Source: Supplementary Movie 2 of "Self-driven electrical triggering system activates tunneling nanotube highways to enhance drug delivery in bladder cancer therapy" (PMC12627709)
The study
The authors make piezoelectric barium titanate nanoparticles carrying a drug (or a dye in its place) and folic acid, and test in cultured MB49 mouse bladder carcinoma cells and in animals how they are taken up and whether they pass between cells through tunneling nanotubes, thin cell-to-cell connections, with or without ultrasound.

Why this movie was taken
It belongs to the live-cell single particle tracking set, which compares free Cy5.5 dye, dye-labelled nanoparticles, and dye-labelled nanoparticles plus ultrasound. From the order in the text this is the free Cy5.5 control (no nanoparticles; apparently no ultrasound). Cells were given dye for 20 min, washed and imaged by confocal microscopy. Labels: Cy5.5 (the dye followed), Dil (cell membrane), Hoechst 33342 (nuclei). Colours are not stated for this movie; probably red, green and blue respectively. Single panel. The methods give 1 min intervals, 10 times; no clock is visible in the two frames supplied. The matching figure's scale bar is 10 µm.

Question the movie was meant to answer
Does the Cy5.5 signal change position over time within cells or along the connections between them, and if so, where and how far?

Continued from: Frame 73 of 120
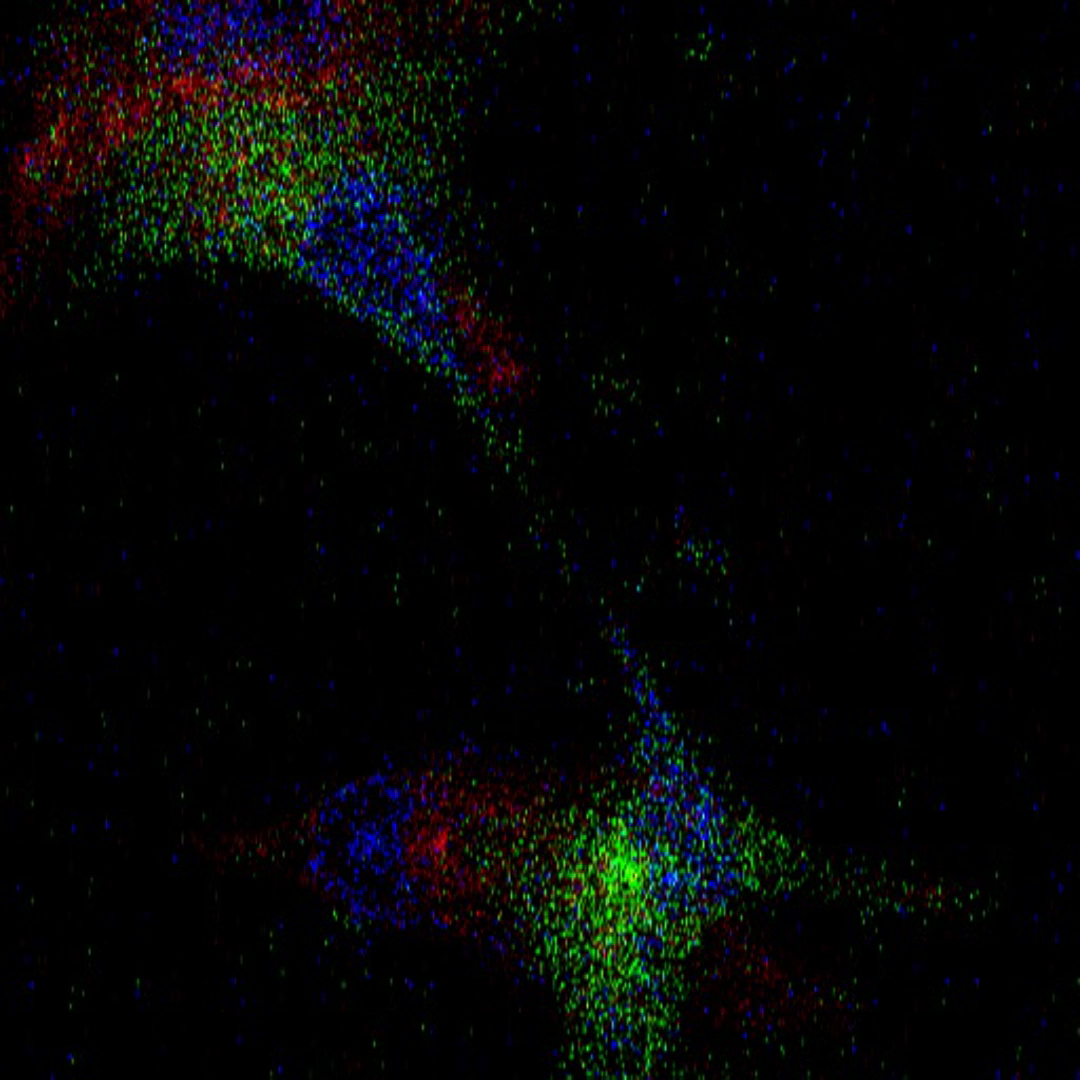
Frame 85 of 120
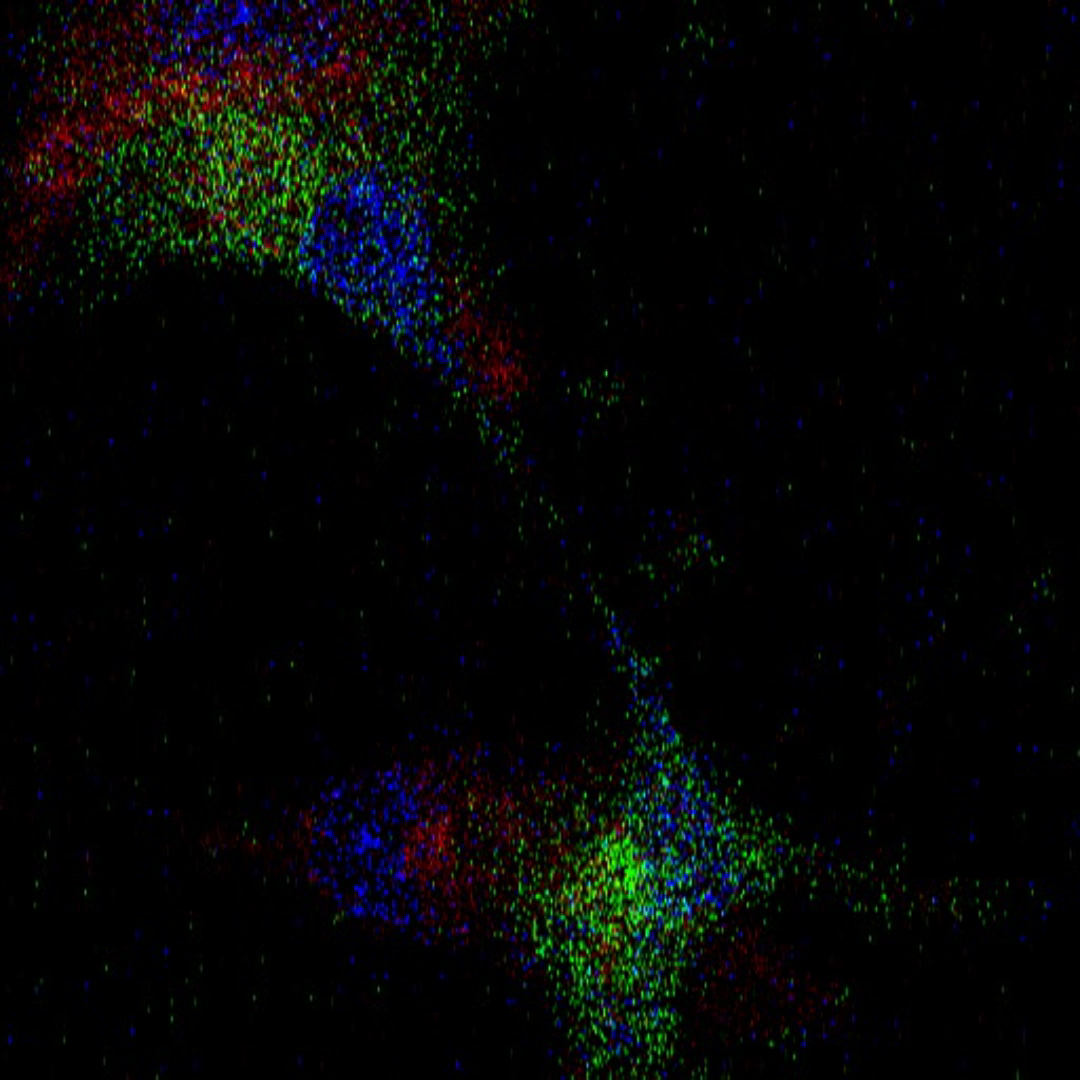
The cells still retain Cy5.5 locally, with no visible transfer along the strand. The lower cell's perinuclear spot becomes more block-like but stays beside the nucleus, and the upper cell's tip patch does not advance. The two lower cells appear to touch, yet each keeps its own pattern: a compact perinuclear spot in one, and a looser, weaker cluster in the DiI-rich neighbour, where overlap from DiI makes the amount hard to judge. Contact alone has not merged these pools, as expected if the dye is bound or enclosed in vesicles, though poor cell-to-cell coupling would also fit.

The membrane strand's lower part becomes easier to follow midway through the interval, while its middle stays thin and both ends remain aligned, consistent with photon noise rather than remodelling. The off-path DiI fragment briefly forms an arc and then loosens; it may be slack membrane left by a cell, but its origin is unknown.

The Cy5.5 spot in the sideways process is present midway and then dims at the end of the interval. No dye appears further along the process, and a similar dip around frame 55 was followed by return at the same site, so the spot has probably not travelled.

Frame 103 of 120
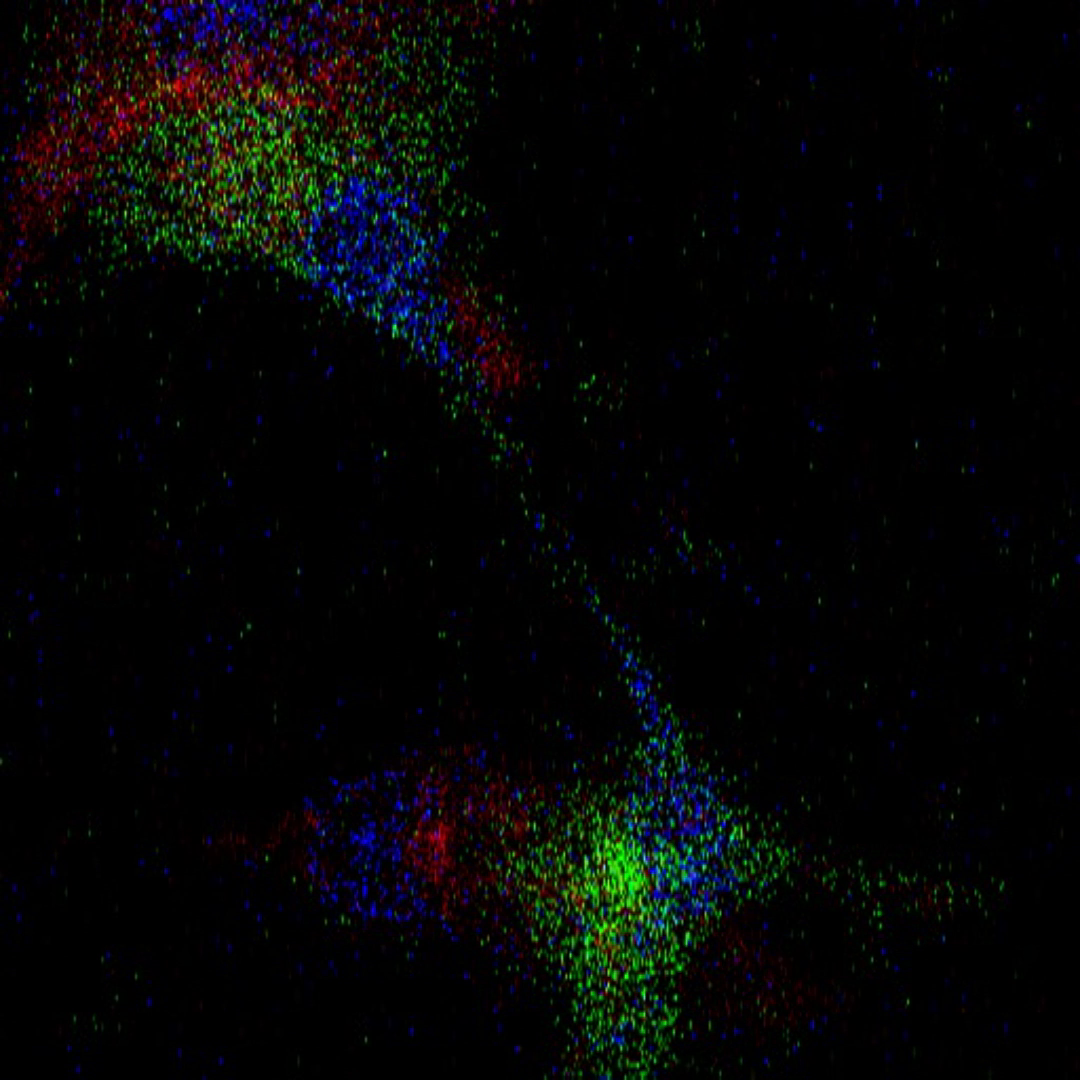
The cells keep Cy5.5 in its established pools, with no visible passage along the strand. The lower cell's spot tightens but stays beside the nucleus, while the upper cell's patch narrows slightly without entering the strand. Both changes fall within earlier flicker and fit dye retained in vesicles or bound to membranes.

The membrane strand shows more of its faint middle on the same path, so its earlier fading still looks like a limit of photon number. The off-path fragment briefly regains its arc, then thins.

The presumed Hoechst signal in the strand's lower root looks denser now. It has been there throughout as the drawn-out end of the lower nucleus; DiI spillover does not fit, since it should be strongest at the DiI-rich spot beside that nucleus, and it is not. The rise is no larger than the noise for so few photons, and the signal shows no steady advance, so it is not evidence of cargo transport.

The Cy5.5 spot in the sideways process is back at its original place. A dye body that can be recognised this long without moving along its process suggests storage rather than transport.

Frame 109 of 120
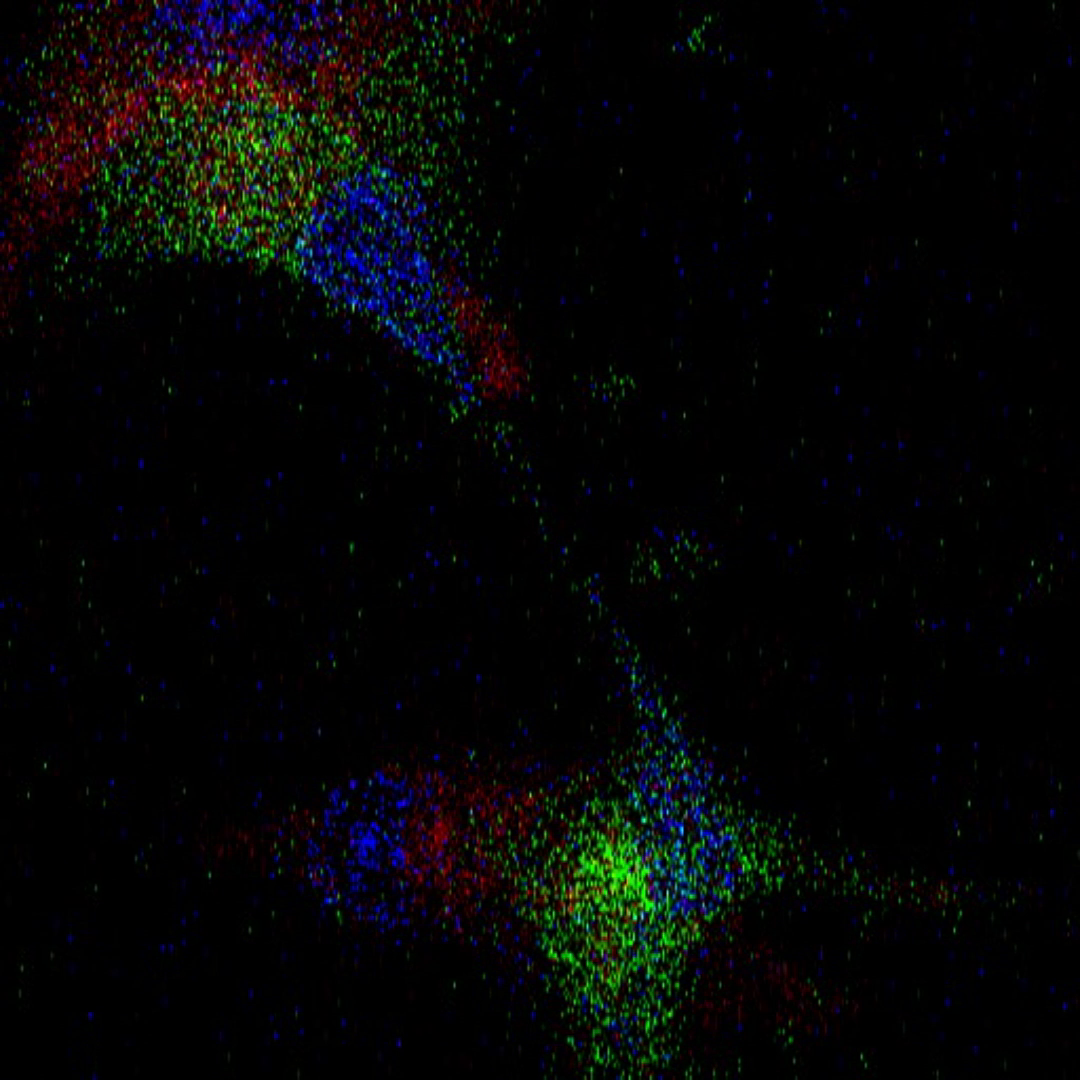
The cells again keep Cy5.5 in place, with none visibly entering the strand. The lower cell's spot becomes looser and dimmer, with dye scattered toward its DiI-rich neighbour; it is at its loosest here, though not far beyond the loosening and tightening expected of photon noise. The nucleus beside it stays well defined, so general defocus is not the explanation. Vesicles jostling locally could contribute but cannot be told from noise. The upper cell's tip patch has not moved, still beside the strand's root.

The membrane strand keeps its course while its lower stretch thins. The presumed Hoechst signal in its lower root is less dense, without anything advancing along the strand, as expected of noise over the steady tapered end of the nucleus. The off-path DiI fragment now looks more like a clump than an arc. The sideways process still holds its small Cy5.5 spot in the same place.

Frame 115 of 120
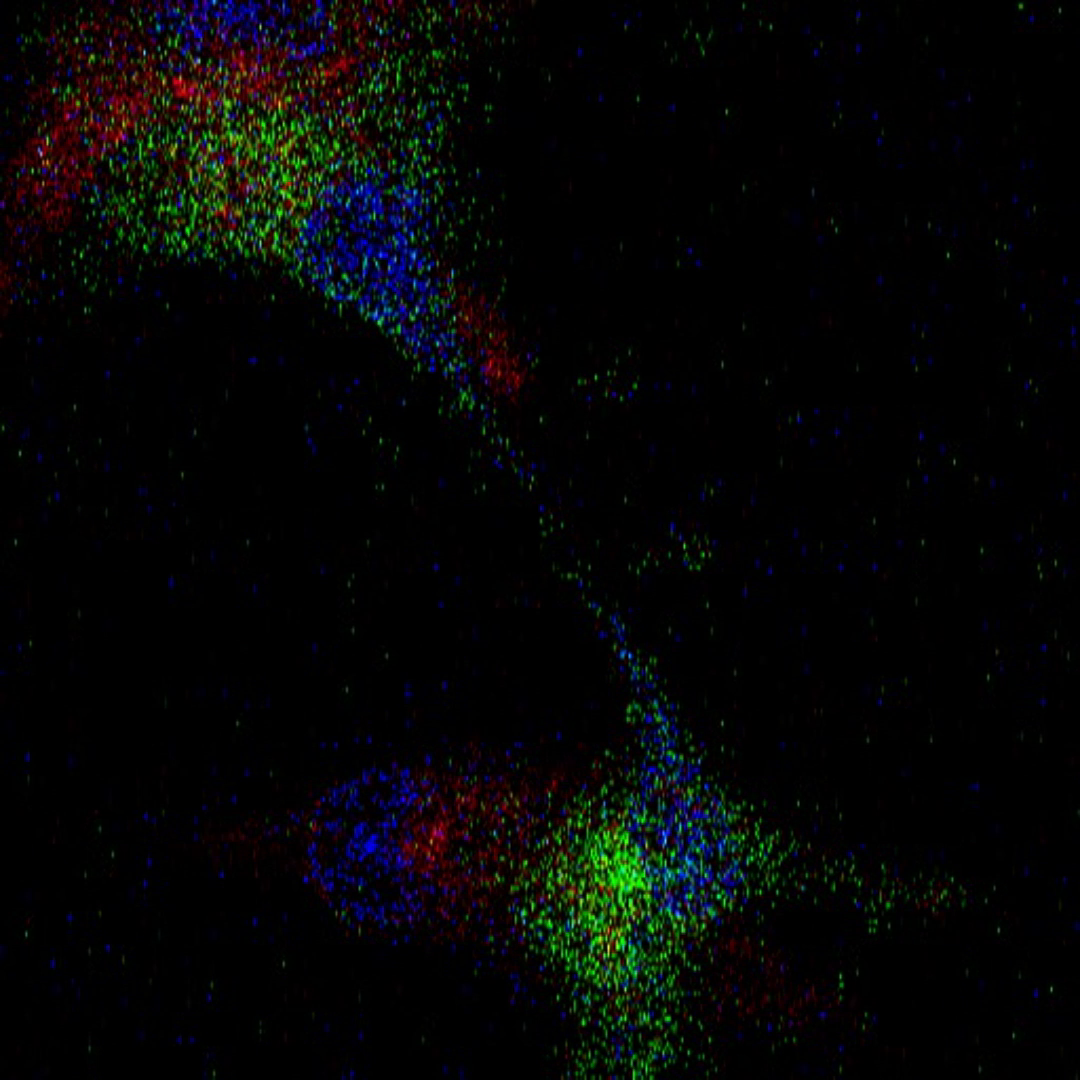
The cells retain Cy5.5 in the same pools, with no visible entry into the strand. The lower cell's dye gathers again at the edge of its nucleus after loosening, so the earlier scatter toward the DiI-rich neighbour did not develop into outward transport. The upper cell's tip patch keeps its place and strength and does not advance, and the small spot in the sideways process is where it began. Stable positions with changing texture fit dye held in vesicles or bound to membranes. If these images are one minute apart, the record covers about nineteen minutes; slower or rarer transfer remains possible.

The membrane strand keeps its path, and DiI shows slightly more of it, mainly toward the two ends, again arguing against breakage. The presumed Hoechst signal reaches a little further up from the lower root. It lies where the lower nucleus tapers into the strand and has stayed there throughout, so a fixed nuclear tail is more likely than moving cargo.

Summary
MB49 cells take up free Cy5.5 and appear to hold it in local pools. Assuming the usual colour assignment, dye lies beside the nucleus of one lower cell, across the upper group, in a patch at an upper cell's tip, in a looser cluster in the DiI-rich lower cell and as a small spot in that cell's sideways process. These pools persist from frame 1 to frame 115, as expected of dye in endosomes or lysosomes, or bound to membranes; dye free in the cytosol should even out within seconds.

A DiI-marked strand links the tapered, DiI-rich lower cell to the upper cell, clearest at frame 31. Taken over the whole record it is continuous. Its middle fades and returns on the same path, mostly as photon noise would make it; the nuclei stay equally sharp, so focus drift is not needed. It may be a tunneling nanotube, a taut retraction fibre or a bridge left from division.

The perinuclear pool loosens around frames 37 and 109 and gathers again by frames 55 and 115, close to the noise and without net movement. The file holds twenty distinct images, each shown for six frames. At one-minute spacing that is about nineteen minutes, which does not match the ten repeats in the methods, so the true duration is uncertain.

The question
The movie answers this partly. Cy5.5 shows no resolvable net movement within cells and no distinct body passing along the strand. The whole field slides slowly by about 6% of a nuclear width. Relative to the nuclei, which share that slide, the trackable pools shift by no more than about 2% of a nuclear width. Without a visible scale bar I cannot give micrometres.

The strand is not free of Cy5.5 signal. A weak, steady trace runs along it, in its middle about 6% as strong as the lower cell's spot. It does not grow or advance. Much of it is probably overlap from DiI, and a little dye in the strand cannot be excluded. Nothing on the strand forms a persistent body like the spot in the sideways process, which marks roughly what could have been seen.

The label assignment is a caution. In the companion Movie 4, bodies that travel along a connection appear in the signal read here as DiI. If the labels are exchanged, the dye would line the strand from the first frame, but neither label shows net movement. Rare or dim carriers remain possible, whether the strand is open is unknown, and this movie alone cannot show what nanoparticles or ultrasound change.

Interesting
First, two Cy5.5 accumulations stay put near possible routes: the patch beside the strand's upper root, and the spot in the sideways process, which dims around frames 55 and 85 but returns at the same site. Vesicles may be held there, or dye may simply fill a cell tip. The positions are fairly certain, the meaning is not. LysoTracker or Rab7, with actin labelling and z-stacks, would test this.

Second, Cy5.5 and DiI are distributed differently. One lower cell has Cy5.5 and almost no DiI, as does a faint area below the DiI-rich cell, whereas the DiI-rich cell has both. A membrane dye that misses whole cells is unexpected, so this may reflect uneven staining or exchanged labels. I am fairly sure of the pattern. Single-stain controls and swapped membrane dyes would test it.

Third, presumed Hoechst fills the strand's lower root in every image, continuous with the lower nucleus, and the upper nucleus also tapers toward the strand. Two nuclei drawn toward each other suggest sister cells. Intercellular bridges arise by incomplete cytokinesis, unlike nanotubes, which form anew (PMC6997949), and chromatin bridges can connect daughter nuclei (PMC12940321). I am fairly sure of the nuclear tail. The much fainter Hoechst in the strand's middle is no stronger than that on connections in the companion movies, so a chromatin bridge is a guess. Imaging from mitosis onward, with tubulin, midbody and lamin markers, would separate a division bridge from a nanotube.

